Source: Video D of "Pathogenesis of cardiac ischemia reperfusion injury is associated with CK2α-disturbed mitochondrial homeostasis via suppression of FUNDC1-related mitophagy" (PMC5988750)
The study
The authors use heart-specific knockout mice and siRNA in isolated heart muscle cells to test what the kinase CK2α and the mitophagy receptor FUNDC1 do in ischemia reperfusion injury. In culture the injury is mimicked by 45 min of hypoxia followed by 6 h of reoxygenation (HR).

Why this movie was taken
It is one of four videos (A-D) of spontaneous contraction in primary cardiomyocytes isolated from wild-type mice, with or without CK2α siRNA, in the HR experiment. The caption says only "Video D" and the frames carry no label; from the order of the set it may be HR plus CK2α siRNA, but this is unsure. It is a single panel of transmitted-light microscopy of a living culture, with a brownish background; no fluorescent marker is described. Frame interval, duration, magnification and scale are not given. Many of the 1789 frames are duplicates (about 426 distinct).

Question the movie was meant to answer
Do the cells contract spontaneously in this condition, and with what rhythm and amplitude?

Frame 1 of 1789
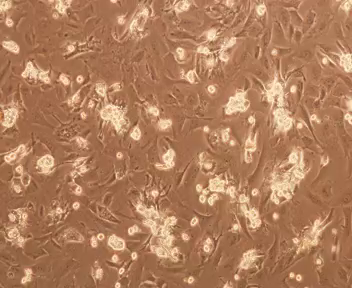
This is a primary culture of mouse heart cells, in which each cardiomyocyte can act as both pacemaker and motor. In such cultures, spontaneous depolarisation opens L-type calcium channels, the entering calcium releases more from the sarcoplasmic reticulum, and the myofilaments shorten until SERCA and sodium-calcium exchange clear it. Gap junctions can join neighbours into one rhythm. Mitochondria supply most of the ATP for cross-bridges and calcium pumps, so hypoxia-reoxygenation can weaken, slow or disorganise beating. Other work indicates that CK2α phosphorylates FUNDC1 and restrains removal of damaged mitochondria; silencing it might therefore preserve contraction. If this is the CK2α siRNA condition, which is unconfirmed, the movie tests that at the level of beating.

The culture is now a sparse, uneven network. Thin, spread cells, some spindle-shaped and probably including fibroblasts, adhere between thick, refractile clumps with processes reaching onto the surrounding layer. Those clumps probably hold many of the cardiomyocytes, though no marker confirms it. Scattered round, refractile cells are poorly spread; they could be dying, detached or never attached, so they do not by themselves prove reperfusion injury. One frame cannot show beating: rhythm and coupling must come from repeated shortening and recoil, within clumps and between them.

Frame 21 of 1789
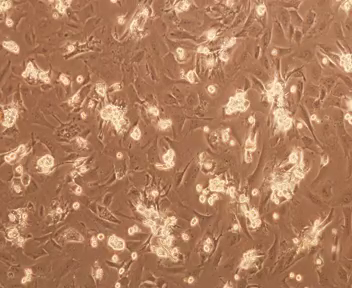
The heart cells show no resolvable contraction over this interval: the thick clumps, the processes anchoring them and the spread cells beneath keep the same outlines and spacing, with no shortening or recoil. If these clumps hold excitable cardiomyocytes, they are probably in diastole, with cytosolic calcium low and cross-bridges mostly detached while the membrane drifts toward its next spontaneous depolarisation.

This stillness does not yet show that beating has failed. The real time covered is unknown and many frames are duplicates, so the interval may fall within one pause between beats. Twitches too small to resolve at this magnification are also possible, as is a loss of excitability or ATP-dependent calcium cycling after hypoxia-reoxygenation. A later coordinated twitch would favour a simple pause, whereas prolonged stillness would favour impaired contraction.

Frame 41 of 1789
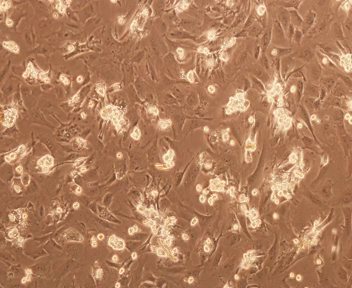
The heart cells now beat. From about frame 25, most of the thick clumps and the granular, spread patches beside them shorten together within a few frames, and they are still partly contracted at the end of the interval. The earlier stillness was therefore a pause between beats. The likely cause is a spontaneous depolarisation that opens L-type calcium channels and triggers calcium release in many cells at nearly the same moment, as gap-junction coupling would allow, though nothing here reports voltage or calcium.

The movement is small, well under 1% of the field's width, and each contracting patch draws its parts closer together while the thin spread cells between patches stay put. The image also sharpens as compression settles, but that affects the whole field, whereas this motion is confined to cell patches. No attached cell rounds up, blebs or detaches.

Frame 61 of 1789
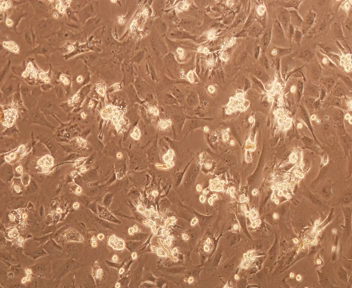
The heart cells relax and return to rest. The clumps that had just shortened recoil to their earlier positions, mostly within the first several frames of the interval, and then hold still. Recoil of this kind is what a twitch should show as SERCA and sodium-calcium exchange clear calcium and cross-bridges detach, so the earlier movement was a contraction and not a lasting change of shape.

Full recoil also argues against hypercontracture, in which calcium overload or ATP shortage holds myofilaments shortened. The cells evidently have enough ATP and calcium pumping to relax after this beat. The thin spread cells between the clumps, many of them probably fibroblasts, are not visibly displaced, so the force stays local to each contracting patch. One beat gives a coordinated twitch but not yet a rhythm.

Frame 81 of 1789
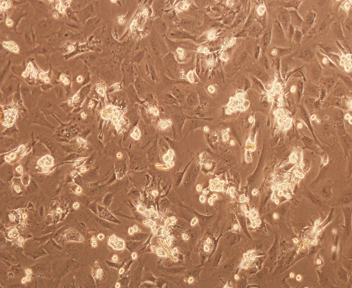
The heart cells stay in diastole across most of the culture. No shared shortening occurs in this interval, and the clumps that contracted earlier keep their relaxed positions, which fits low cytosolic calcium and mostly detached cross-bridges while the membrane drifts toward its next depolarisation.

The rest is not complete everywhere. A few small, separate patches shift slightly on their own, out of step with the rest of the culture. These could be local twitches in myocytes weakly coupled to their neighbours, or local calcium release that does not spread, although movement of this size in a single patch is hard to tell from passive jostling.

The attached cells keep their spread shape, with no new rounding or blebbing. With one shared beat so far and no time scale, the silence cannot be turned into a rate, but it no longer suggests failed contraction.

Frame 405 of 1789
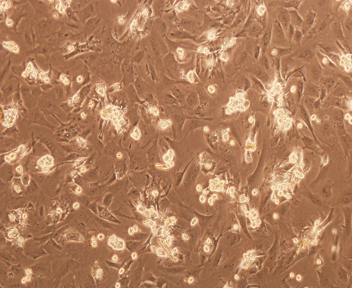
The heart cells contract together four times in this interval, peaking near frames 112, 190, 274 and 349, and they relax fully after each beat. The spacing of 75 to 84 frames is fairly even, so the culture has a working pacemaker rhythm. Nearly all the moving patches start within the resolution of the distinct images, which fits electrical coupling across the field better than many cells beating independently.

Each twitch stays shortened for about 15 to 20 frames, roughly a fifth of the cycle, leaving a long diastole. The elongated, refractile cell between the clumps moves in step with them, so it is either contracting or being pulled. Not every clump takes part: the compact, rounded clump beside that cell barely moves, and probably holds few working myocytes or is poorly coupled. No attached cell detaches or stays shortened.

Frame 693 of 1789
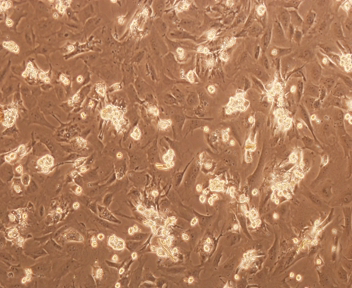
The heart cells complete three more shared beats, peaking near frames 451, 535 and 616, each followed by full relaxation. The first comes late, about 102 frames after the beat before it, and then the usual spacing of about 81 to 84 frames returns. The late beat is about as large as the others, so the pacemaker delayed its firing while the myofilaments kept their ability to shorten.

During that long pause a single flat patch near a clump with comb-like processes moves alone, near frames 415 to 430, and its neighbours do not follow. It could be a local twitch or calcium release too weakly coupled to excite the network. Ordinary pacemaker variability would explain the delay equally well.

The elongated cell with the rod-like band shifts with every shared beat. The attached cells show no new rounding or detachment.

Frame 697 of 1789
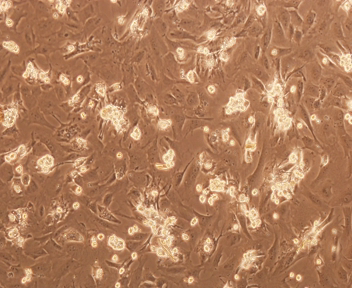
The heart cells are caught starting a beat. They are at rest at the start of this very short step, and four frames later the contracting clumps have already reached full shortening, all across the field together. So fast and simultaneous an onset fits an action potential that spreads through coupled cells and triggers calcium release in each, well before the slower phase of relaxation.

In the moving clumps, the parts draw together by roughly 1 to 3% of their length, a displacement of no more than about a quarter of one percent of the field's width. That small size explains why the clump outlines look nearly unchanged by eye. The sheet of thin cells between them stays in place. With only one or two distinct images here, the order in which the patches start cannot be resolved.

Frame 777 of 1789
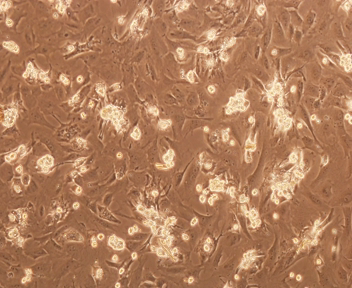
The heart cells finish the beat and pass through a full diastole. The clumps stay shortened for about a dozen frames, recoil by about frame 721, and then hold their relaxed positions almost to the end of the interval. Relaxation is slower than the abrupt onset, as expected when calcium must be pumped back into the sarcoplasmic reticulum or out of the cell before cross-bridges detach.

Near frames 751 to 770, one flat patch beside the clump with comb-like processes moves alone while the rest of the culture stays quiet. It also takes part in the shared beat, so this could be an extra local twitch that fails to excite its neighbours. The elongated cell with the rod-like band recoils together with the clumps, so its band moves with the beat and not at random. The cells show no lasting shortening or detachment.

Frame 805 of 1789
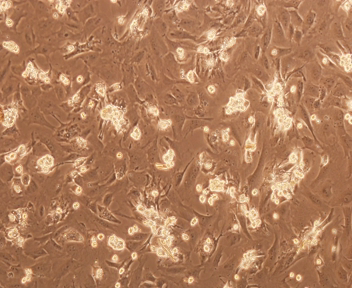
The heart cells make one more shared beat, and the interval captures most of it. They begin to shorten right at the start, reach full shortening by about frame 790, hold it briefly, and have largely recoiled by the end. This beat follows the last by about 90 frames from peak to peak, so the pacemaker rhythm continues with modest variation.

The clumps contract together, but they do not relax equally fast. One slanting, elongated clump is still releasing at the end, when others are nearly at rest. It may clear calcium more slowly or be stretched back by stiffer attachments; these images cannot tell which.

The elongated cell with the rod-like band moves and returns in the same beat. That makes passive rocking unlikely as the only cause, but the cell may be pulled by its neighbours. No cell remains shortened as in hypercontracture.

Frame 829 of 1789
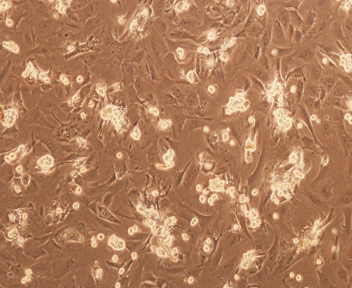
The heart cells complete their relaxation and remain in diastole. Most clumps are already near rest at the start, and the small movement that remains is a continuation of recoil, clearest in the slanting, elongated clump that was last to release. The two-lobed clump beside the elongated cell, which contracted with the rest, now holds its resting position.

This is the quiet phase between beats: calcium has probably been cleared, and the cells wait for the next spontaneous depolarisation. The compact, rounded clump near the elongated cell stays still here as it nearly does during beats, so quiet alone does not distinguish a resting myocyte clump from one that is not contracting. No new beat starts, and no attached cell rounds up or detaches.

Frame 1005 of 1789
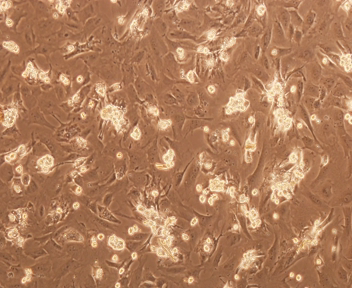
The heart cells complete two more shared beats, peaking near frames 868 and 946, and rest at both ends of the interval. The spacing is about 75 to 78 frames, so the rhythm has returned to a slightly shorter cycle after the longer one before it. Both beats recoil fully. Their movement is about a tenth smaller than in most earlier beats, which may reflect real beat-to-beat variation in calcium release, or few distinct images catching the peak.

The elongated cell shifts in step with the clumps each time. The similar refractile rod against a nearby clump hardly moves, because that clump itself barely beats. The elongated cell is therefore part of the contracting network, actively or by being pulled. The thin spread cells between patches stay in place, and no attached cell detaches or remains shortened.

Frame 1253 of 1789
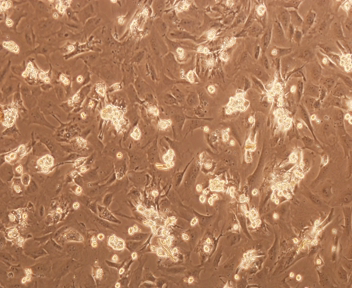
The heart cells keep a steady shared rhythm, with three beats peaking near frames 1027, 1108 and 1192, about 81 to 84 frames apart. Each is followed by complete relaxation, and the culture is at rest at the end. The first two beats are slightly smaller than the third, but there is no progressive loss of contraction, so ATP supply and calcium cycling are keeping up with this rhythm over the period filmed.

The contracting patches are separated by thin cells that do not visibly move, yet they start together. In other cultures fibroblasts can link separate mouse cardiomyocytes electrically (PMC3123623), so the spread cells may carry excitation between the clumps without contracting; thin myocyte strands could do the same. A few patches also make small extra movements between shared beats, which suggests that coupling is uneven.

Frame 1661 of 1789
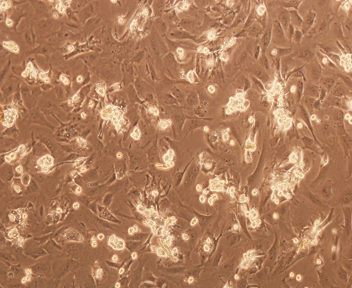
The heart cells continue their shared rhythm with five beats, peaking near frames 1273, 1345, 1423, 1504 and 1582. The spacing is 72 to 81 frames, about the same as earlier or slightly shorter, and the beats are as large as before. Each recoils fully, so the culture neither tires nor slides into sustained shortening.

No further beat has occurred by the end, about one usual cycle after the last peak. The recording stops refreshing its image shortly before then, so it cannot show whether the next beat is only due or already late.

The elongated cell moves with every shared beat, while the lower part of the largest clump and the compact, rounded clump beside that cell remain nearly still. These probably hold non-beating or poorly coupled cells, perhaps dead ones; no viability marker reports which. The attached cells show no new rounding.

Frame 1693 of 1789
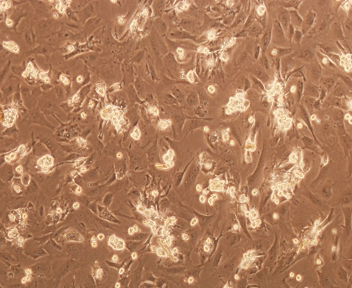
The heart cells make another shared beat and relax again within this interval. They are at rest at the start, fully shortened by about frame 675 of this thousand, that is frame 1675, and back at rest at the end. The clumps draw together in the same places and directions as in earlier beats, so the same myocytes are being recruited.

This beat comes about 102 frames after the previous one, a pause as long as the one earlier in the movie. The image does not refresh for about 20 frames just before the beat, so its exact onset, and the true length of the pause, are less certain than before. If real, one late beat with normal size fits a delayed pacemaker, and not a loss of contractile strength. The elongated cell with the rod-like band moves and returns in step.

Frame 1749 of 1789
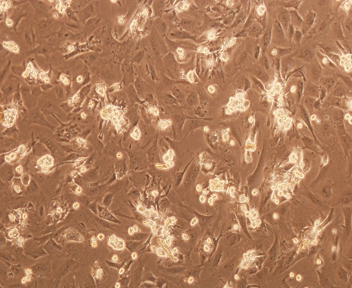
The heart cells rest between shared beats for nearly the whole interval. After the last recoil, the clumps and their processes keep their relaxed positions, and only in the last few frames is there a faint first movement that may be the next contraction beginning.

This diastole shows that the myocytes return to the same resting length after a beat, with no residual shortening left over. That fits calcium being cleared between beats and enough ATP to detach cross-bridges, and it argues against creeping hypercontracture. Nothing reports calcium or ATP directly, however. A few isolated patches still shift slightly out of step, as before. The attached cells keep their spread shape and show no new detachment as the movie nears its end.

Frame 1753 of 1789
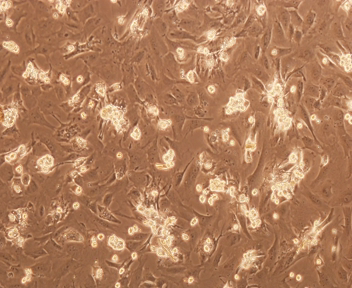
The heart cells start a shared beat in this very short step. Across the field, clumps that were almost at rest are fully shortened four frames later, drawing together in the same places as in earlier beats. The abrupt, simultaneous onset fits electrical excitation of coupled cells followed by calcium-triggered shortening, and it is too fast and too widespread for crawling or spreading.

The rod-like band on the elongated cell shifts at the same moment as the clumps, so its tilt belongs to this beat. The cell may be shortening itself or being pulled by attached neighbours. The rod beside the neighbouring clump barely moves, because that clump is one of the few that hardly contract. The onset is too quick for these images to show where the beat begins.

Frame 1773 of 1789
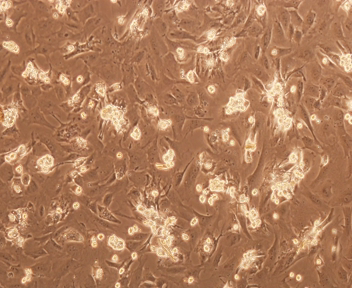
The heart cells hold their shortening briefly and then relax. The clumps stay contracted until about frame 1765 and have largely recoiled by about frame 1771, returning toward the positions they held before the beat. This is the relaxation expected as SERCA and sodium-calcium exchange lower calcium, and it takes longer than the onset did.

The elongated cell and its rod-like band swing back with the clumps, so the recoil is present there too. The beat follows the last by about 75 frames, so the cycle has returned to its usual length after the long pause before it.

The attached cells show no new rounding or detachment, and no clump stays shortened, so this beat ends without visible injury.

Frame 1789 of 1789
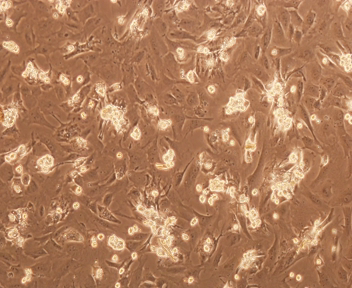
The heart cells finish the movie in diastole. The last traces of recoil fade and no new beat begins, which fits a cycle that still has most of its length to run.

Over the whole movie the culture beats spontaneously 22 times, about once every 81 frames, with all but two gaps between 72 and 90 frames. About 30 patches contract nearly together, and the size of the beat varies by only about 5% with no downward trend. The movement is small: a few percent shortening at most, confined to the patches, with the thin cells between them still. Lost pacemaking or failed calcium cycling across the culture is therefore ruled out, although some clumps barely move. The attached cells keep their shape and adhesion. If this is the CK2α siRNA condition, which is unconfirmed, contraction is present after injury, but this field alone cannot show that silencing preserved it.

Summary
The heart cells in this field beat spontaneously and together from near the start to the end of the movie. In such cultures, spontaneous depolarisation releases calcium, sarcomeres shorten, and the cells relax as SERCA and sodium-calcium exchange clear calcium; gap junctions can spread the rhythm. Here 22 shared beats occur, peaking near frame 34 and then about every 81 frames to frame 1759. In each beat about 30 separate patches, both refractile clumps and granular spread cells beside them, draw their parts together by roughly 1 to 3% and then recoil. Onset takes one or a few distinct images, the shortened state lasts about 12 to 24 frames, and diastole fills the rest of the cycle. The same patches move in the same directions from beat to beat. The thin cells between them do not visibly move, and a few clumps, including a compact one beside the elongated cell, barely contract. Attached cells keep their shape and adhesion, without visible hypercontracture or new death.

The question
Yes, the cells contract spontaneously, with a shared and fairly regular rhythm: 22 beats in 1789 frames, a median gap of 81 frames, most gaps 72 to 90, and two long gaps of about 102 frames before the beats near 451 and 1684. A rate in beats per minute needs the missing time scale. Amplitude is small, with displacements up to about a quarter of one percent of the field's width, but steady: beat size varies by about 5% with no trend. By the same measurement, Video A has 23 regular beats, Video C has 16 at about 111 frames, with about half the area moving, and Video B has an irregular, weakly synchronised rhythm. Video D therefore resembles A more than C. If C were HR and D were HR plus CK2α siRNA, this would fit preserved beating, but the labels are unconfirmed, each video is one field with a different cell layout, and an equal time scale is assumed.

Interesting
First, patches across the whole field beat together although the cells between them look still. I am sure of the synchrony, to within a few frames. Fibroblasts may link them electrically, as they can in mouse cell networks (PMC3123623), or thin myocyte strands may run between them. Voltage or calcium imaging, with troponin and connexin 43 staining, would tell these apart.

Second, some patches also move between shared beats, and one flat patch does so alone during the pause before frame 451. I am fairly sure of the movement and unsure of the cause: weakly coupled myocytes, local calcium release or passive jostling. The second long pause includes about 20 frames in which the image did not refresh, so its length is less certain. Calcium imaging with true timestamps would test both.

Third, some clumps hardly contract while their neighbours do. They could be dead, uncoupled or mostly non-muscle cells, and earlier injury is one possible reason. A viability dye, troponin staining and electrical pacing would show which.

